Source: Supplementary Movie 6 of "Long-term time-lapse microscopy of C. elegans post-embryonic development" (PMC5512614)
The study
The authors confine single Caenorhabditis elegans in small hydrogel chambers filled with E. coli OP50 bacteria as food, and use very short exposures to image them, without immobilization, as they move, feed and grow from egg to adult. They apply this to cell division, cell migration and gene expression.

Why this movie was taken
It tests whether fluorescence intensity can be used to follow gene expression in one animal. The strain carries mgIs49[mlt-10p::GFP-PEST], a transcriptional reporter (green) for mlt-10, a gene essential for molting; the hypodermis is its reported site of expression. The strain also carries a separate ttx-3 reporter that expresses GFP in neurons in the head; this signal is not mlt-10. Grey is transmitted light. Single panel showing one chamber, nominally 250 × 250 × 20 µm. Ecdysis (shedding of the old cuticle, at the end of each larval stage L1–L4) is scored by a shed cuticle appearing in the chamber. Imaged about every 20 min at 22 °C; the printed clock is hours after hatching (−4 to 46 h). Scale bar 100 µm.

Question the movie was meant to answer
Does mlt-10 reporter fluorescence change during development, and if so when and where in the body, and how does this relate to the molts?

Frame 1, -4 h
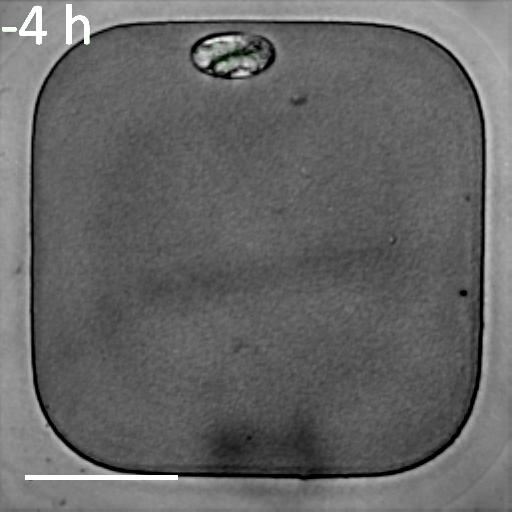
The system is a single *C. elegans* whose body is wrapped in hypodermis, an epithelium that secretes the collagen cuticle. Because the cuticle limits the growing animal, the hypodermis rebuilds it four times: a new cuticle is made under the old one, which then loosens and is shed at ecdysis, ending each of L1–L4. In other work, many molting genes, mlt-10 among them, are transcribed in pulses timed to this cycle. The mlt-10 promoter here drives GFP carrying a PEST sequence, which sends the protein for rapid degradation, so the signal should fall soon after transcription stops instead of accumulating. The experiment asks whether that signal rises and falls in one feeding, growing animal, and whether its peaks line up with shed cuticles. GFP in the ttx-3 head neurons has to be discounted.

At 4 h before hatching, the animal is still a late embryo inside an intact eggshell about 55 µm long. Its body is already elongated and folded back on itself, so the hypodermis has formed and reshaped the embryo into a worm; the first larval cuticle is probably being laid down about now. Only faint fluorescence shows within the folds. It could be ttx-3 neurons, weak mlt-10 activity or autofluorescence, so it isn't yet evidence of mlt-10 expression. The bacterial food around the egg is untouched.

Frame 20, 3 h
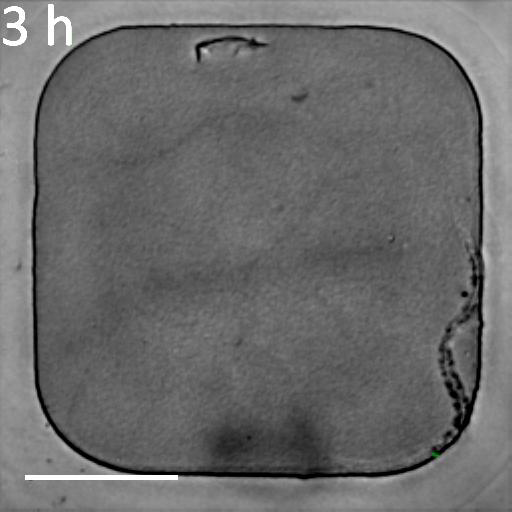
The hypodermis ran one pulse of mlt-10 promoter activity before hatching and then shut it off. The reporter climbed from -3 h, lit up most of the folded embryo, far beyond a few head neurons, and held a plateau until about -1 h, so the faint signal at -4 h may have been its onset. No molt follows this pulse, but in other work the embryonic epidermis secretes the first larval cuticle at about this stage, so mlt-10 is probably tied to cuticle building rather than shedding alone. The wider molting oscillator is also known to start in embryos and to pause after hatching (PMC7370751).

The signal had already fallen by about half within the intact egg at the end of the -1 h mark, so the shut-off began before hatching. The larva was caught leaving the shell at 0 h, with only faint signal left in its trunk, and by 1 h that was essentially gone, as expected if transcription stopped and PEST sped GFP loss; unfolding also thins the signal. The compact spot that persists in the head, in front of the granule-filled intestine, fits the ttx-3 neurons. The L1 now roams the chamber, with no sign yet of a new molting program.

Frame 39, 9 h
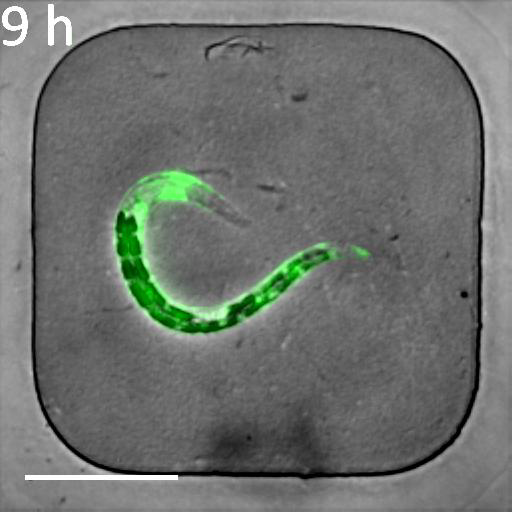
The hypodermis has launched its first larval pulse of mlt-10 promoter activity, steeply and nearly body-wide. From 3 to 7 h only the ttx-3 neurons shone in the head; traces appeared in the body at 8 h, and by 9 h the reporter was bright from behind the head to the tail. Because PEST keeps shortening GFP's life, so fast a rise implies strong new transcription. This extent fits hyp7, the syncytium covering most of the body, whose many nuclei probably respond to a shared timing signal. The snout stays dim, perhaps because its separate hypodermal cells express less. The ttx-3 spot is now swamped.

The silent phase was one of feeding and growth: the larva lengthened from roughly 250 to over 300 µm, and its intestinal granules became denser. No shed cuticle is evident; the thin lines from 6 h that break up are probably tracks through bacteria. Expression thus precedes L1 ecdysis, consistent with preparing the next cuticle.

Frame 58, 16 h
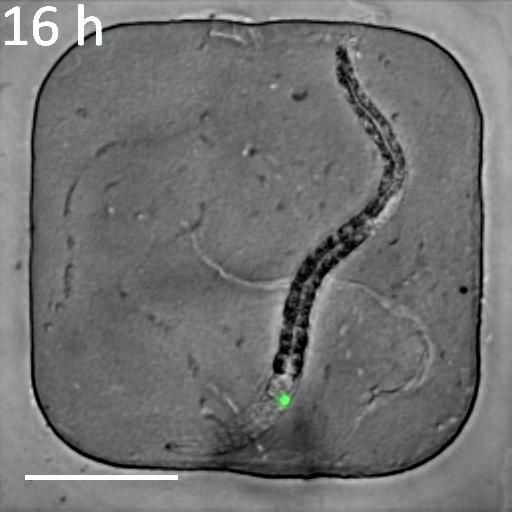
The L1 molt is completed, and the hypodermis then switches its mlt-10 program off. The reporter was very bright by 11 h and peaked at 12 h, before any shed cuticle was visible. At 11 h the larva hardly changed posture between successive frames, fitting the quiet lethargus known to precede ecdysis. By the start of 13 h the animal, still bright along most of its body, had left an empty tube of cuticle behind that was absent at the end of 12 h, so ecdysis fell in that gap, making this an L2. The signal weakened at 14 h, was patchy at 15 h and is now gone from the body. Transcription probably slowed just before ecdysis, with PEST clearing the remaining GFP; the protein's lag hides the exact shut-off. One pulse therefore spans cuticle preparation and shedding, then ends soon afterward.

The persistent head spot confirms that the ttx-3 neurons are independent of this cycle. The shed cuticle, no longer supported by a body, has crumpled. The L2 is now about 350 µm long, and fresh tracks through the bacteria show that it is moving through its food. The pale gap beside the mid-intestine is probably the gonad primordium.

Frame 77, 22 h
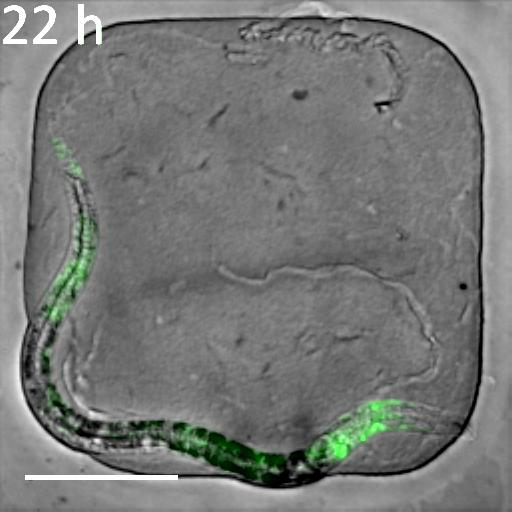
The hypodermis has run its second larval mlt-10 pulse, and the L2 molt fell within it. After only a brief silence, the reporter reappeared in the head late in the 16 h mark, was strong in head and tail by 18 h, filled most of the body by 19 h and was brightest at 20 h. The trunk between them was weaker at first, including where the gut is no darker, so expression there probably starts later or builds more slowly. From 19 to 20 h the larva lay almost motionless, probably in the lethargus that precedes ecdysis, and then moved again. By 21 h a second crumpled cuticle lay in the chamber, placing ecdysis between 20 and 21 h, about 8 h after the first.

The new L3 is already losing signal: dimmer at 21 h, patchy now, with the head brightest and parts of the trunk nearly clear. Transcription has probably dropped, leaving PEST-tagged GFP to decay. This repeat supports a recurring molt-linked program. The animal is now nearly 500 µm long. Its intestine paled as the molt approached and has only begun to darken again, which suggests that storage granules are used while feeding pauses.

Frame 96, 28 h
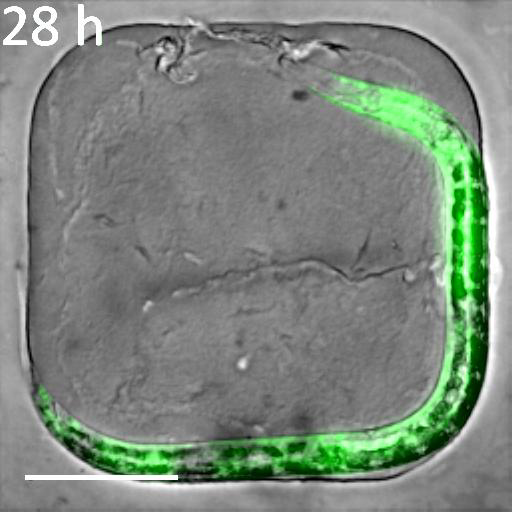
The hypodermis has completed another off-on cycle and is now deep into a third larval mlt-10 pulse, before the L3 molt. The remaining GFP cleared by 24 h, and at 25 h only the ttx-3 neurons shone. The reporter then returned in the head and the tail region by 26 h, with weaker signal between, filled most of the body by 27 h and is brighter still now, reaching nearly to the snout. Head and tail therefore led again. Bright margins flanking the intestine fit hypodermal expression.

Onsets in the larva near 9, 17 and 26 h, some 8 to 10 h apart, suggest a developmental oscillator drives the promoter. No third cuticle is evident, so expression again precedes ecdysis. Over the past hour the L3 has shifted only a little along the wall and the reporter has levelled off, so pre-molt lethargus has probably begun.

The intestine darkened along its length by 24–25 h, then paled in patches as the pulse rose. That strengthens the idea that reserves rebuilt by feeding are drawn down around molts. The L3 is now nearly 600 µm long.

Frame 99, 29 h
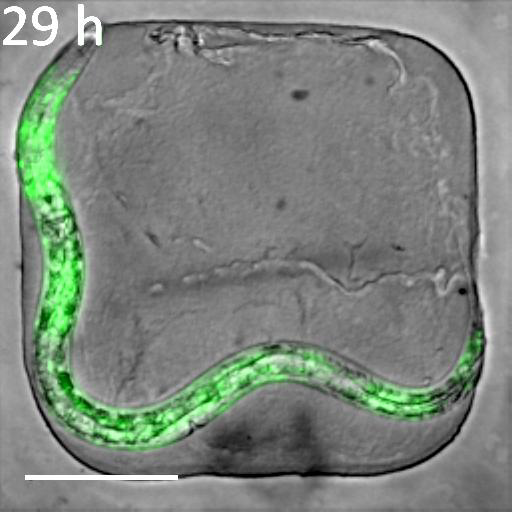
The hypodermis has passed the peak of its third larval mlt-10 pulse, and the L3 molt looks imminent, although ecdysis is not yet shown. After staying almost in place, with the reporter brilliant behind the head and level for about an hour, the animal travelled widely through the chamber. The reporter is now about a quarter weaker and patchier along the trunk, though still body-wide, so transcription has probably slowed while PEST removes GFP; posture and focus could contribute. The return to vigorous movement after the quiet spell fits an animal leaving lethargus to work free of its old cuticle.

A faint, wispy strand lies where the body had been, and the older cuticle remains are stretched along the wall. The strand lacks the paired edges of a cast tube, so it is more likely displaced bacteria or debris than the L3 cuticle.

A small notch in one body margin near mid-body, present in the same place as the worm moved, fits the vulval precursors' descendants beginning to invaginate, as expected near the L3-to-L4 transition.

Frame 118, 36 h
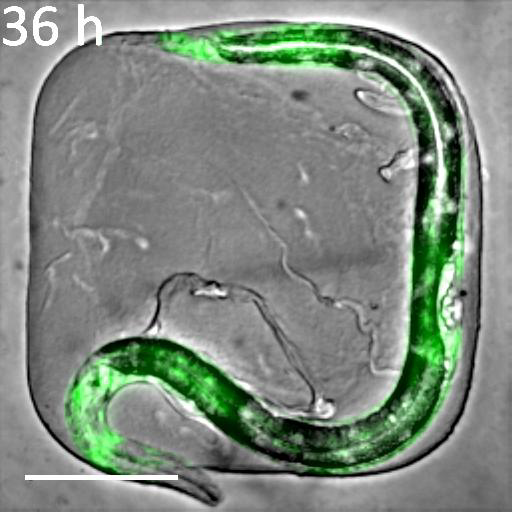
The hypodermis has finished its third larval mlt-10 pulse, passed through a silent phase and begun a fourth. At the start of 30 h a fresh, folded cuticle tube lay along the wavy path the body had occupied at 29 h, so the animal crawled out of its L3 cuticle between those frames, about 9 h after the second ecdysis. By then the reporter was patchy.

The last hypodermal signal lingered in the head and anterior trunk into 31 h; from late 31 h to 34 h the L4 showed only the ttx-3 neurons. At 35 h mlt-10 returned first in the tail region, with a trace at mid-body, then around the pharynx; by 36 h it was nearly body-wide, strongest near head and tail and around mid-body, with the snout still dim. This onset, again about 9 h after the last, strengthens the oscillator idea. No fourth cuticle is clear yet.

During the silence the intestine darkened, consistent with reserves rebuilt by feeding, and the body thickened. A pale, refractile strip roughly 60 µm long now lies along the ventral mid-body. It is too long to be the vulval lumen alone, and more probably shows the developing vulval epithelium and uterine tissue around it.

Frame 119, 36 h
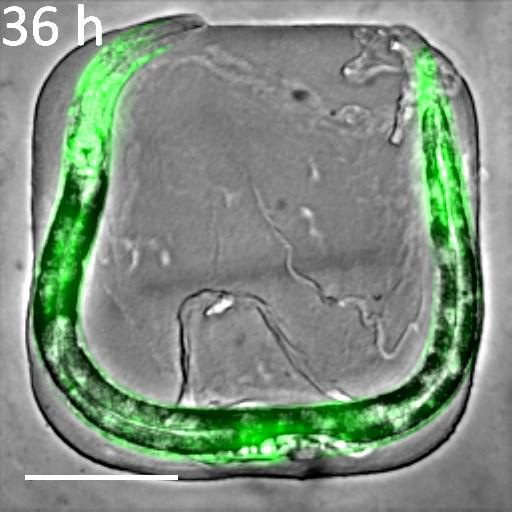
The hypodermis is still building up its fourth larval mlt-10 pulse, with signal more than half again as strong as in the last frame. The reporter is brighter around the pharynx and now extends much farther forward from the tail. A gain this clear between neighbouring frames implies that transcription is outpacing PEST-driven loss of GFP, although posture and focus add some uncertainty. The snout remains dim. The midbody is not uniformly behind: the stretch around the vulva is nearly as strong as the head and tail, while the trunk just anterior to it and the trunk between vulva and tail are weaker. The reporter is about as strong over dark gut as over pale tissue, so these differences are probably regional expression rather than masking by granules.

The L4 has travelled and reoriented around the chamber, so it has probably not yet entered the quiet period that precedes ecdysis. The old cuticle remains are displaced, probably by its body, but no new cuticle is present. The pale ventral strip at the vulva now contains bright rounded bodies of uncertain identity; eversion is not evident.

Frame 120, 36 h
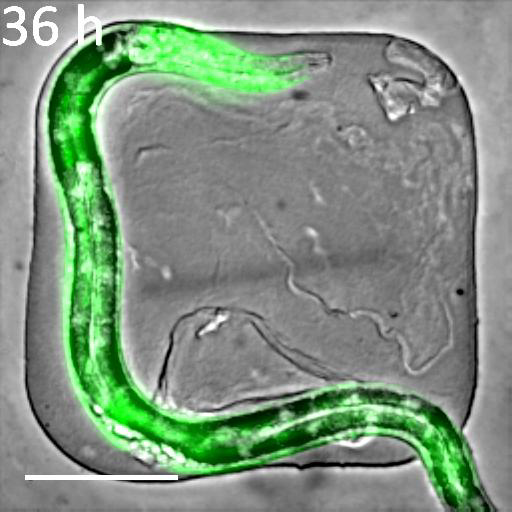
The hypodermis is now extending its fourth larval mlt-10 pulse into the trunk while it strengthens further in the head. Behind the dark anterior intestine, a stretch of trunk leading toward the vulva was pale and weak in reporter; its signal has about doubled, and its margins are brighter. Because that tissue was already pale, gut granules can't explain its earlier dimness, and the dark anterior gut just ahead of it carries some of the strongest signal. This part of the trunk therefore probably switches on later or accumulates GFP more slowly. The trunk behind the vulva is also rising but remains weaker. The snout tip remains dim.

The L4 is still active: it has slid forward around the chamber, and its tail now pushes past the chamber edge, so the tail tip's expression can't be judged. No new shed cuticle is visible, so this rise again precedes ecdysis. The bright rounded bodies have travelled with the vulval region, so they belong to the animal or cling to it.

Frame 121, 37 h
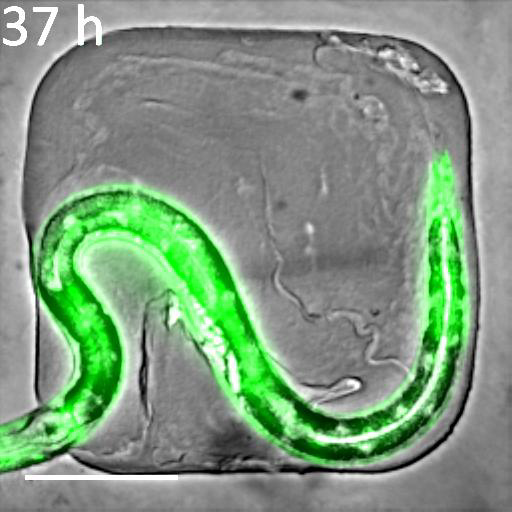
The hypodermis is still raising its fourth larval mlt-10 pulse, and the anterior trunk is now catching up. Signal has grown by nearly a third since the last frame, even with the front of the head out of view, so new transcription is probably still outpacing PEST-driven loss. The trunk from the anterior gut to just past the vulva glows much more strongly, over dark intestine as much as beside it. The tail is back inside the chamber and bright almost to its end, settling what couldn't be judged at 36 h. Between vulva and tail the reporter remains at about half the tail's level or less. Since gut equally dark near the head reads strongly, slower or weaker local expression explains this better than masking by granules. The head now pushes past the chamber edge, so its paler look may reflect focus or compression rather than falling expression.

The L4 has backed tail first and thrown its trunk into a deep bend, so it is not yet in a quiet pre-molt phase. No new shed cuticle is visible. The bright bodies remain with the vulval region, with no clear eversion.

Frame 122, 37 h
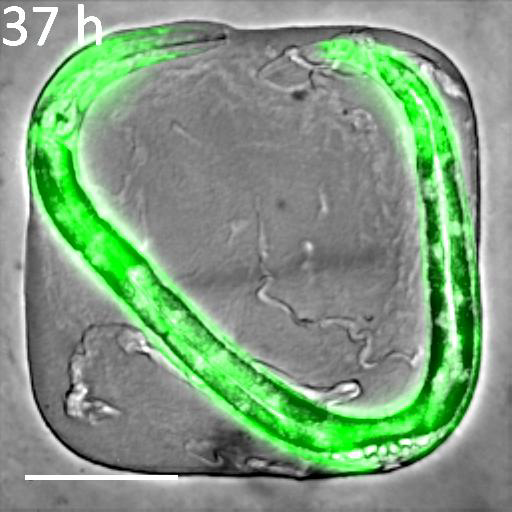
The hypodermis is holding its fourth larval mlt-10 pulse high, with signal along nearly the whole body and only a modest further rise, part of which comes from the head returning to view. The head is back inside the chamber and bright around the pharynx as far back as the terminal bulb, so its earlier paleness probably came from focus or compression rather than falling expression. Only the snout tip stays dim, as in previous pulses. The anterior gut, the vulval region and the tail are strongest. The trunk between vulva and tail has risen a little but still carries about half as much reporter as either neighbour. Dark gut farther forward shows some of the highest signal, so granules are unlikely to be hiding it, and regional expression in the hypodermis probably differs.

The L4 has backed around the chamber tail first, so its body-wall muscles are still driving locomotion and the quiet period before ecdysis has not begun. Its movement has probably dragged and crumpled the old cuticle beside the anterior trunk; nothing shows a fourth cuticle. The bright bodies again travelled with the vulval region and now lie in a row within the ventral margin, making attached debris less likely.

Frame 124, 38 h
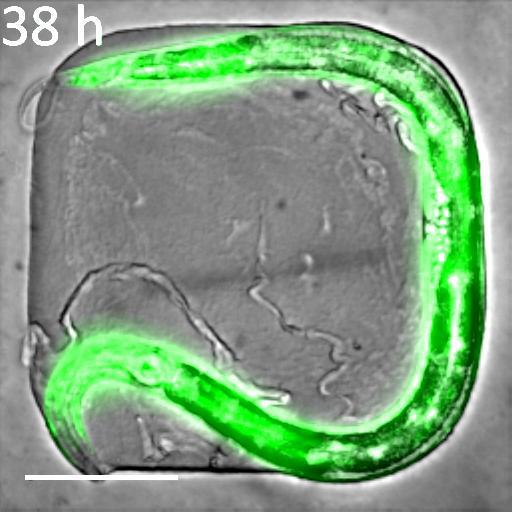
The hypodermis is keeping its fourth larval mlt-10 pulse high, rising only slightly, and the L4 has rolled over. The ventral margin with its row of bright bodies faced outward and now faces the centre of the chamber, so we probably see the animal's other flank. Pale and dark stretches have swapped: the trunk just anterior to the vulva now shows dark gut with a bright line, while much of the trunk posterior to it is pale. In C. elegans the two gonad arms lie on opposite sides of the intestine, so each flank shows mostly gut in one half of the body and gonad in the other.

The reporter does not swap with them. It remains strongest at the anterior gut, around the vulva and in the tail, and still drops to about half in the trunk between vulva and tail and, less evenly, just anterior to the vulva. The roll therefore serves as a test: gut and gonad change how the tissue looks, but the dimmer stretches stay at the same body positions, so they probably reflect regional hypodermal expression.

The L4 is still bending and travelling, and no fourth cuticle is visible.

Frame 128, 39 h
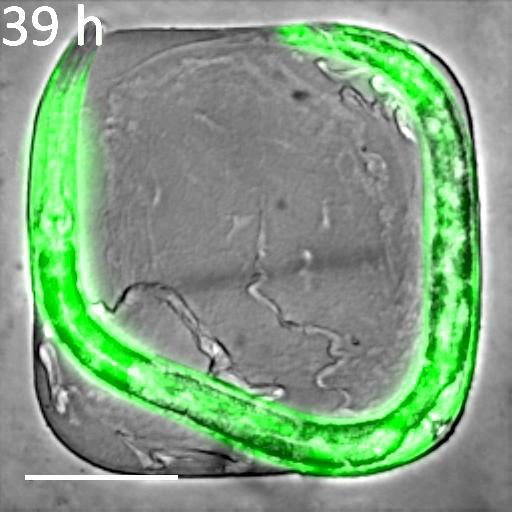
The hypodermis has brought its fourth mlt-10 pulse to its maximum, late in the 38 h mark, and the signal has since slipped by only about 7%. Transcription is probably now barely offsetting PEST-driven loss, still before L4 ecdysis.

The animal has also rolled over again: its vulva now faces the chamber wall. The trunk between anterior gut and vulva looks pale again, and dark gut patches lie behind the vulva. The reporter itself keeps the same pattern through both rolls, strongest at the anterior gut, vulva and tail and weaker in between, so regional expression, not gut and gonad position, probably sets those differences.

For most of this hour the trunk stayed almost in place while the head swung and the body rolled; the animal then slid forward along the wall. In other work lethargus alternates stillness with movement, and abrupt rolls about the long axis occur almost only then, perhaps loosening the old cuticle (PMC4099128). The L4 has therefore probably entered lethargus. No fourth cuticle is visible.

A thin, unlabelled extension beyond the glowing tail curled and shifted with it, probably the tail whip, although loosened cuticle is possible. If it is the whip, the tail's bright end is only its base.

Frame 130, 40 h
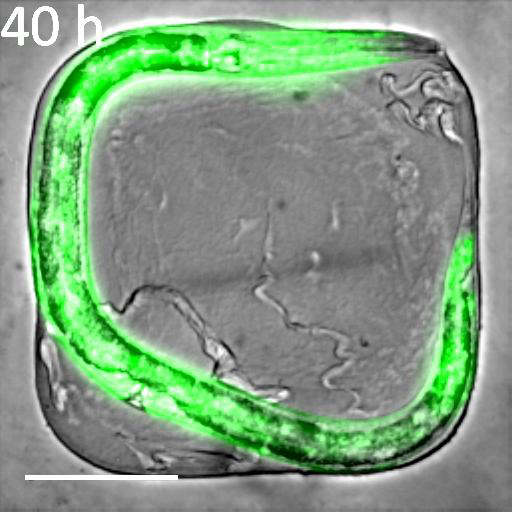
The hypodermis is still expressing mlt-10 along most of the body, but its fourth pulse is now declining, with L4 ecdysis not yet visible. Total signal is down by about an eighth since the last note. The reporter stays very bright around the pharynx and anterior gut, and the snout tip stays dim. The trunk between vulva and tail has lost roughly a quarter of its signal while the anterior gut has lost a tenth or less, so the drop is probably a real, locally earlier fall in transcription, exposed quickly by PEST, rather than an effect of focus.

The L4 crawled forward about 200 µm and rolled twice on the way, with the vulva briefly facing the chamber centre. After an hour of near stillness, such movement and repeated rolling fit the active bouts and flips of lethargus, which may loosen the old cuticle, better than ordinary foraging. The vulval lumen, seen edge-on during the roll, was a narrow slit, perhaps narrowing before eversion. The thin extension still trails the tail along the wall, supporting a tail whip. The tail has pulled clear of the old cuticles, with no clear new one among them.

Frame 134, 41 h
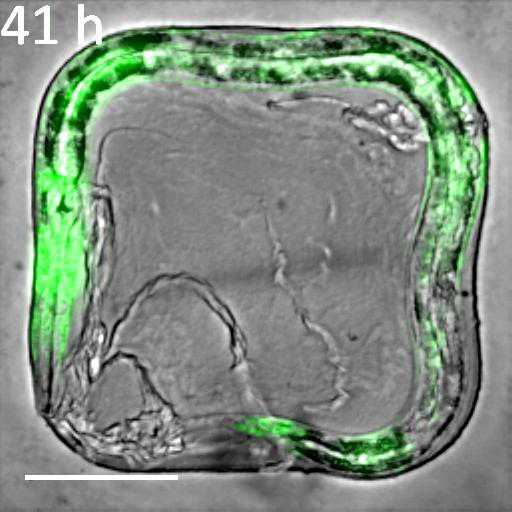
The animal has probably just completed its L4 molt and become a young adult, with the hypodermis well into shutting off its fourth mlt-10 pulse. Beside the head lies a new folded tube ending in a long fine thread, with a large crumpled mesh in front of the snout. The thread resembles the cast lining of a tail whip, so this is probably the fourth cuticle, shed within the last twenty minutes or so, about 11 h after the third. Displaced older cuticles may contribute to the mesh.

The reporter faded before this material appeared: signal had already fallen by about 40% since 40 h while no new cuticle was present, first most clearly between vulva and tail, then through the anterior trunk. Head and tail stay bright. Transcription therefore probably drops before ecdysis, and PEST then clears the GFP. The stretches that reached the lowest levels during the pulse are now the first to look clear.

Until 41 h the animal only shuttled back and forth by roughly a quarter lap and rolled again, as expected near the end of lethargus. It then turned right around within one interval, the same one in which the cast cuticle appeared.

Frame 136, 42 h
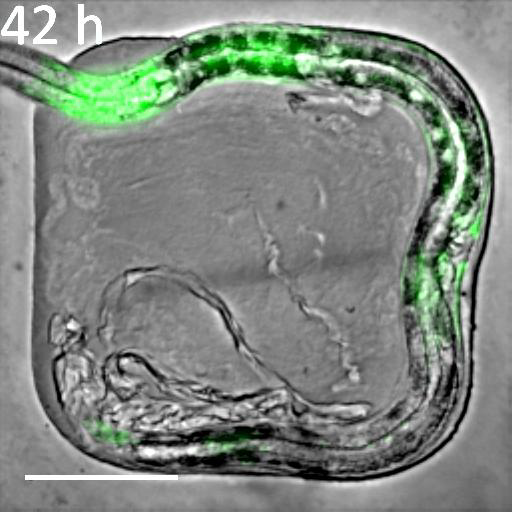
The hypodermis is continuing to shut off its fourth mlt-10 pulse, with GFP clearing unevenly along the young adult. The trunk from just behind the vulva to the tail is now almost clear, and the tail, still bright at 41 h, has faded to a few weak patches. The anterior trunk has dimmed too, while strong signal remains around the pharynx and, less so, over the anterior gut. Probably little new GFP is being made posteriorly, so PEST-driven loss dominates; the head may stop later or simply start from more protein. Signal also lingers beside the vulva, perhaps in hypodermis or vulval epithelium. The snout has pushed beyond the chamber, so its dimness can't be judged.

The animal crawled forward, then reversed, drawing its head back and sending its tail past the shed tube. The tube and mesh were left behind and compacted separately from the body, strengthening the case for completed L4 ecdysis. Body-wall muscles clearly work freely within the new cuticle.

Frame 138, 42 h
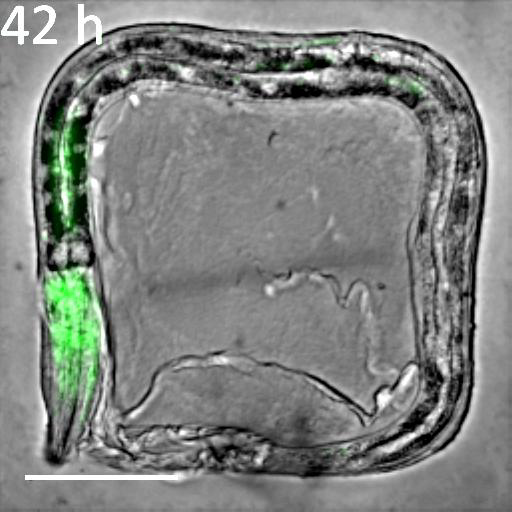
The hypodermis has nearly finished clearing its fourth mlt-10 pulse, and the shut-off now reads as a retreat toward the head. The weak tail patches persisted into the first part of the interval but are now gone, the posterior trunk is clear, and only faint traces remain beside the vulva. Signal over the anterior gut has weakened to a dim stretch. PEST-driven loss thus probably outruns any remaining synthesis across most of the body.

Around the pharynx the reporter is still strong, ending sharply near the start of the intestine. Hypodermis there may stop later or start with more GFP; ttx-3 neurons add signal but probably can't account for its full extent.

The young adult turned right around twice, with the head back within the chamber in between, so its snout could be seen: dim again, as in earlier pulses. Such vigorous movement fits a completed molt. The shed tube was dragged along separately, and no embryos are evident.

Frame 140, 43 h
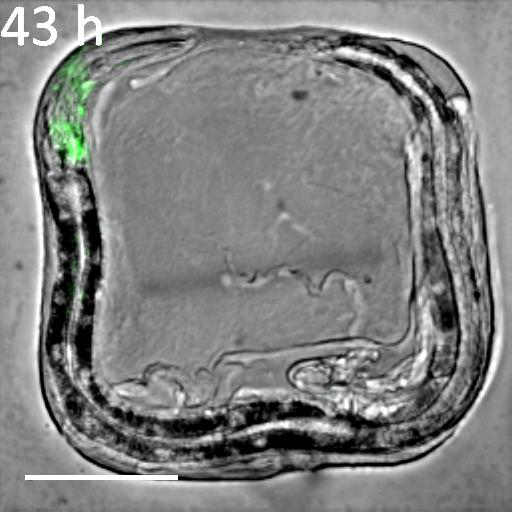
The hypodermis is now shutting off its fourth mlt-10 pulse in the head as well, so the strong signal there at 42 h was a late remnant rather than lasting adult expression. Around the pharynx the reporter has gone from nearly continuous to patchy, and the dim stretch over the anterior gut has faded to a few specks. The last traces beside the vulva have gone, leaving the rest of the body essentially clear. PEST-driven loss thus probably now dominates everywhere; the head could still have stopped later or simply started with more GFP. The ttx-3 neurons should account for a growing share of what remains.

The young adult turned around, then moved about half a lap forward, so head posture may exaggerate the patchiness. It now nearly encircles the chamber, roughly 850 µm long. Its intestine looks darker on both sides of the pale lumen, possibly because post-molt feeding is rebuilding reserves, though orientation could contribute. No new cuticle or embryos are evident.

